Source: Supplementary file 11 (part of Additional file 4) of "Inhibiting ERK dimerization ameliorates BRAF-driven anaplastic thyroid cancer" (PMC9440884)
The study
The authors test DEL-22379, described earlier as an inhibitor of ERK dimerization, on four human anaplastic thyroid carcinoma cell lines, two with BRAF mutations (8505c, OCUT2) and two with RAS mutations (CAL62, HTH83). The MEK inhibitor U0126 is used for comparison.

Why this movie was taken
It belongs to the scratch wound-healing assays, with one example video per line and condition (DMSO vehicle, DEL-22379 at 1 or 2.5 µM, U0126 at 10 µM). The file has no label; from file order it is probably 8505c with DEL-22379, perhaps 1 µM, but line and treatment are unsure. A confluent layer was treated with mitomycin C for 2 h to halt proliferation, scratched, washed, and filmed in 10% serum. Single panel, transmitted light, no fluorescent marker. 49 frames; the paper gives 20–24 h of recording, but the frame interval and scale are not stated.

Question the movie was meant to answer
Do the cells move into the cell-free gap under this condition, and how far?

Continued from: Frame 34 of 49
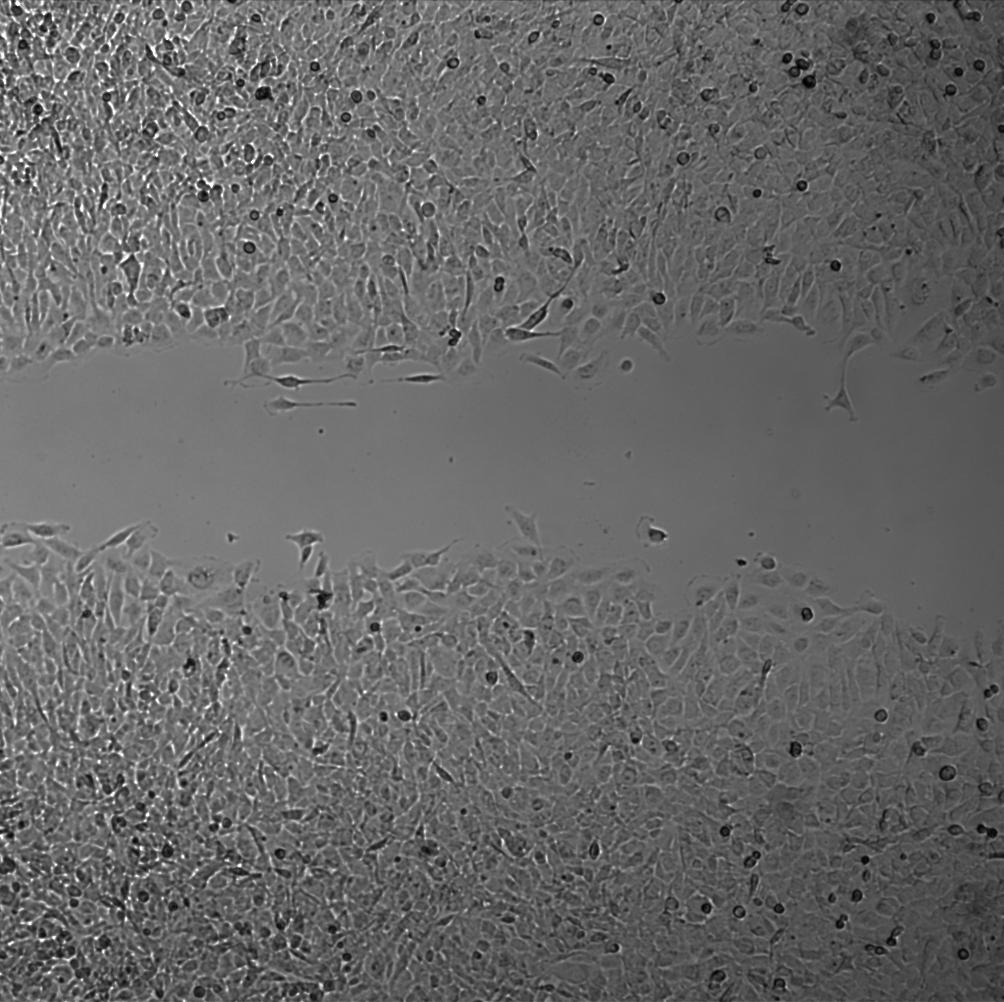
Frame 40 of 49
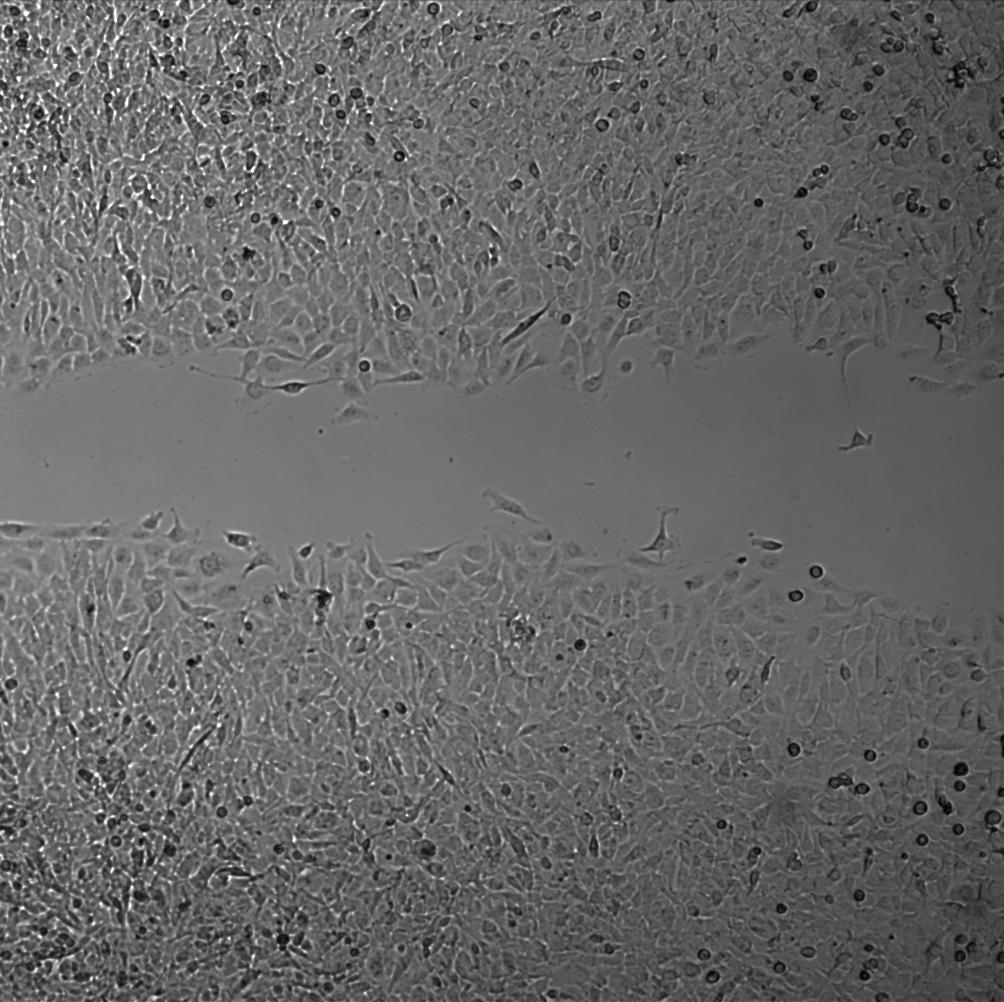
The connected sheets keep closing the wound, taking roughly another 15% of the remaining gap, with least advance where the upper margin holds the tether's base. The lagging end of the lower front still gains ground.

Cells outside the sheet polarize strongly but inconsistently. The long-tailed spindle near the upper lobe reverses toward its tail side, shortens and flattens, so a former rear can probably become a front. The compact cell ahead of the lower front swings its long axis around and re-extends while neighbours reach its base, so it gets no farther across the gap. The three-armed cell does keep crossing, drawing its tether to a thread, then spreading sideways at the tip. Rear release has not clearly finished.

Another cell in the lower sheet fragments into a blebbed cluster, consistent with apoptosis. More round cells also lie over the sheets. Some shift position and are probably detached and drifting, but others are mitotic: at least two large round cells in the lower sheet split into pairs that no longer stand out soon afterwards, so loss and division run side by side. Neither sheet opens visible holes.

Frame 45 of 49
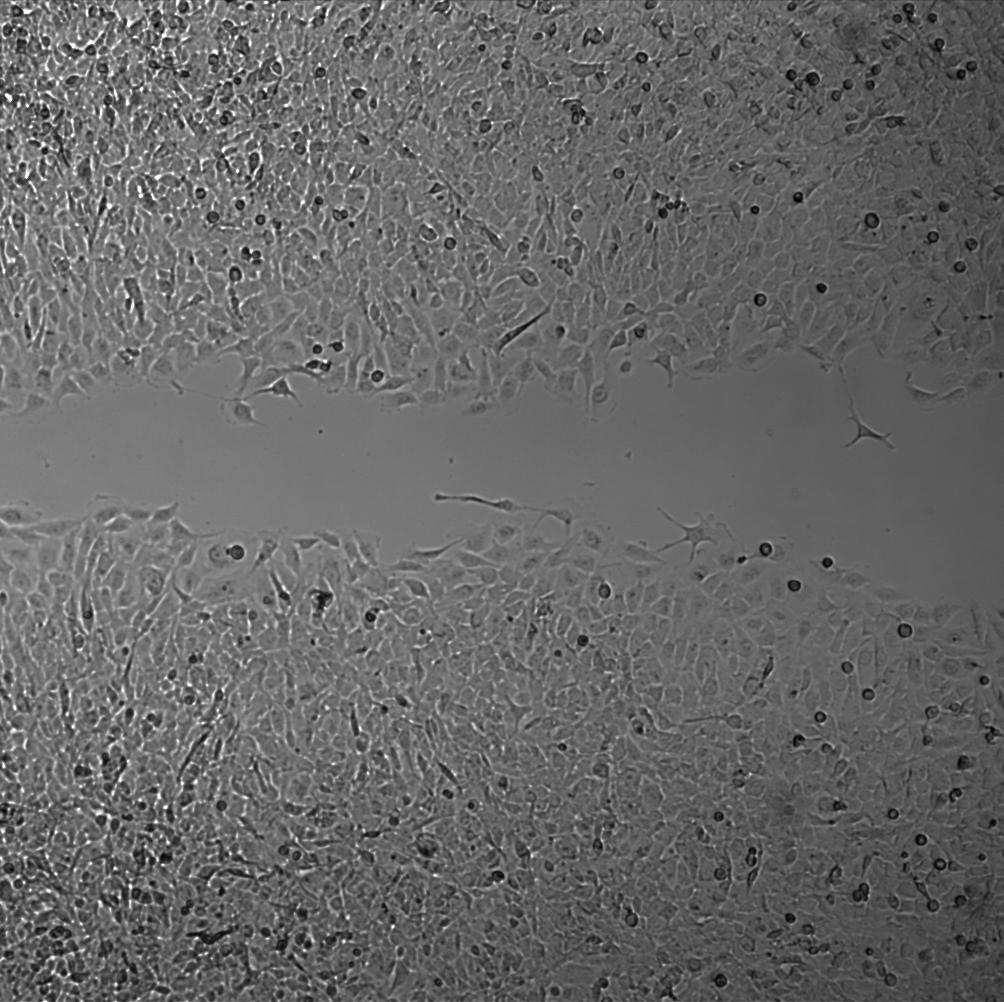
The two sheets keep closing the wound at about the same pace as each other, narrowing the gap by roughly another 10–15%, with a clear gain at the lower end that once lagged. The lone flat cell near the upper lobe contracts to a spindle, then a small compact form, and rejoins the margin, so leaving the sheet remains reversible.

Leaders that cannot release do not get far. The tethered cell stops advancing: it stretches sideways, then its tether thickens into a third arm and its body is drawn slightly back, probably because tension along a still-anchored rear now balances its protrusions. The compact cell ahead of the lower front re-extends into a long spindle nearly parallel to the edge, its rear touching a front cell, while an edge cell nearby spreads into a many-armed star.

The long-stationary rod comes alive, flattening and joining the lower front as it arrives. The cell that had crawled out beside it instead shrinks, blebs at its surface and rounds up into a smooth sphere, through mitotic entry, contraction or injury. On the upper lobe, an edge cell rounds up and then becomes a pair, consistent with mitosis among the leaders. The blebbed cluster disperses without leaving a visible hole, so neighbours probably cover or already underlie it.

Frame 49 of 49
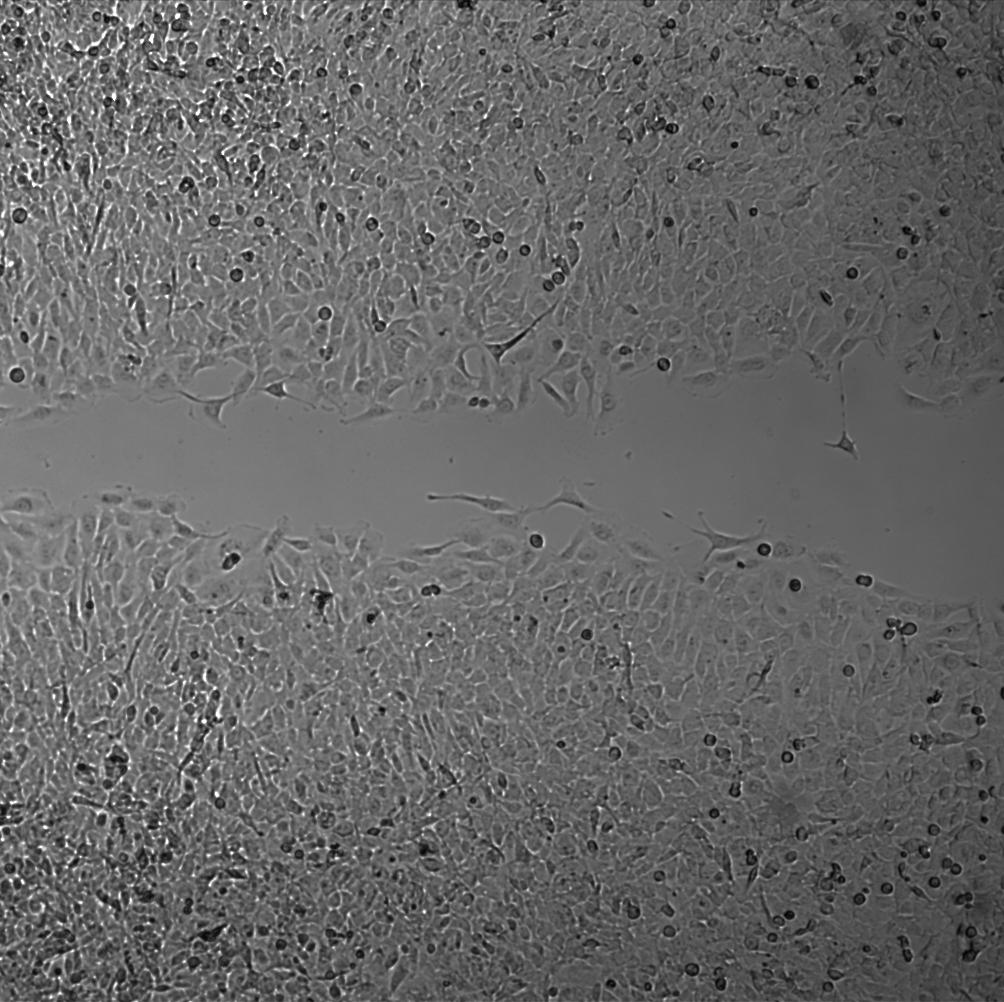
The two sheets are still closing the wound as the recording ends, taking another 10–15% of the remaining gap but leaving a continuous strip. Nearly three quarters of the original opening has been covered, so this condition allows sustained migration. Without DMSO, partial slowing remains possible.

Division is plainly not shut down. A flat cell at the upper edge rounds up and then becomes an adjoining pair, consistent with mitosis at the front. The cell that had rounded at the lower front also becomes a pair, so its rounding was probably mitotic, and at least three more round cells within the lower sheet split in this short interval. Cells thus still escape mitomycin C late in the recording, so closure may not be purely migratory.

Protrusion remains local. The tethered cell pulls in its side arms but stays anchored, probably limited by rear adhesion. The long spindle ahead of the lower front hardly advances, while its neighbour spreads forward into an angular shape. Near the upper lobe, a leader slides sideways and spans a small bay, probably holding its neighbours through tension rather than leading them across.

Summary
A scratch gave confluent anaplastic thyroid carcinoma cells free space, and they closed most of it by crawling as two loosely joined sheets. If 49 frames span 20–24 h, one frame is about 25–30 min. By frame 4 (about 1.5 h), edge cells had spread lamellipodia and the retracted rim had flattened. By frame 11 (4–5 h), the gap was about three quarters of its starting area; by frame 22 (9–10 h), about 55%; by frame 40 (16–20 h), about 35%; and at the end, about 27%. Edge cells moved fastest until about frame 22, then slowed to roughly half that speed. Movement spread backward: only the first rows moved at first, then rows farther back joined and lengthened toward the gap, always slower than the edge. Single cells left, reversed, rounded up and often rejoined. Protrusion probably used Rac/Arp2/3-driven actin, and rear release myosin and adhesion turnover, though neither was imaged. Divisions continued throughout, and a few cells died.

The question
Yes, the cells move into the gap, and the movie shows this clearly. Comparing frames 1, 11, 22, 40 and 49, both fronts advance and cover nearly three quarters of the opening. Along most of the wound the final gap is about a fifth to a quarter of its first width, but at one end it is still about 40%, and the fronts never meet. Distance in micrometres cannot be given without a scale. Three neighbouring films of similar-looking cells, also unlabelled, close further: one completely by about frame 45, the other two by about 90%. Part of this reflects the slightly wider starting gap here, but absolute advance is also about 10–20% smaller. That fits partial slowing in this condition without proving it, because it is one film each and which is DMSO is unknown. If this is 8505c with DEL-22379, the dose did not abolish migration. Continuing divisions mean closure may not be purely migratory.

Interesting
Cells that leave the sheet stay motile but lose direction (frames 11–45). Crowding or neighbour contact may steer these mesenchymal-like cells. Moderately sure of the behaviour, unsure of the cause. Track sheet and escaped cells, with junctions weakened by N-cadherin knockdown if it is expressed.

The sheet changes from crisscrossed spindles (frame 1) to a more polygonal, cobblestone-like layer (frames 22–49), and by eye the neighbouring films stay more spindle-shaped. This could be re-spreading, or partial epithelial reversion if ERK output is reduced. Fairly sure of the change, not of the cause. Compare labelled DMSO and U0126 films and stain cadherins and vimentin. Phospho-ERK would report U0126 but not DEL-22379, which blocks dimers without affecting ERK phosphorylation [PMC12692606], so ERK dimers should be assayed on native gels.

Round cells become pairs despite mitomycin C: at least eighteen such events, from frame 4 to frame 49, most flattening into the sheet within a few frames when followed. More round cells also lie over the sheets late, some mitotic, others probably dying or detached. Sure that arrest is incomplete, unsure how much it adds to closure. Use H2B-GFP, EdU and a caspase-3/7 reporter, with and without mitomycin C.

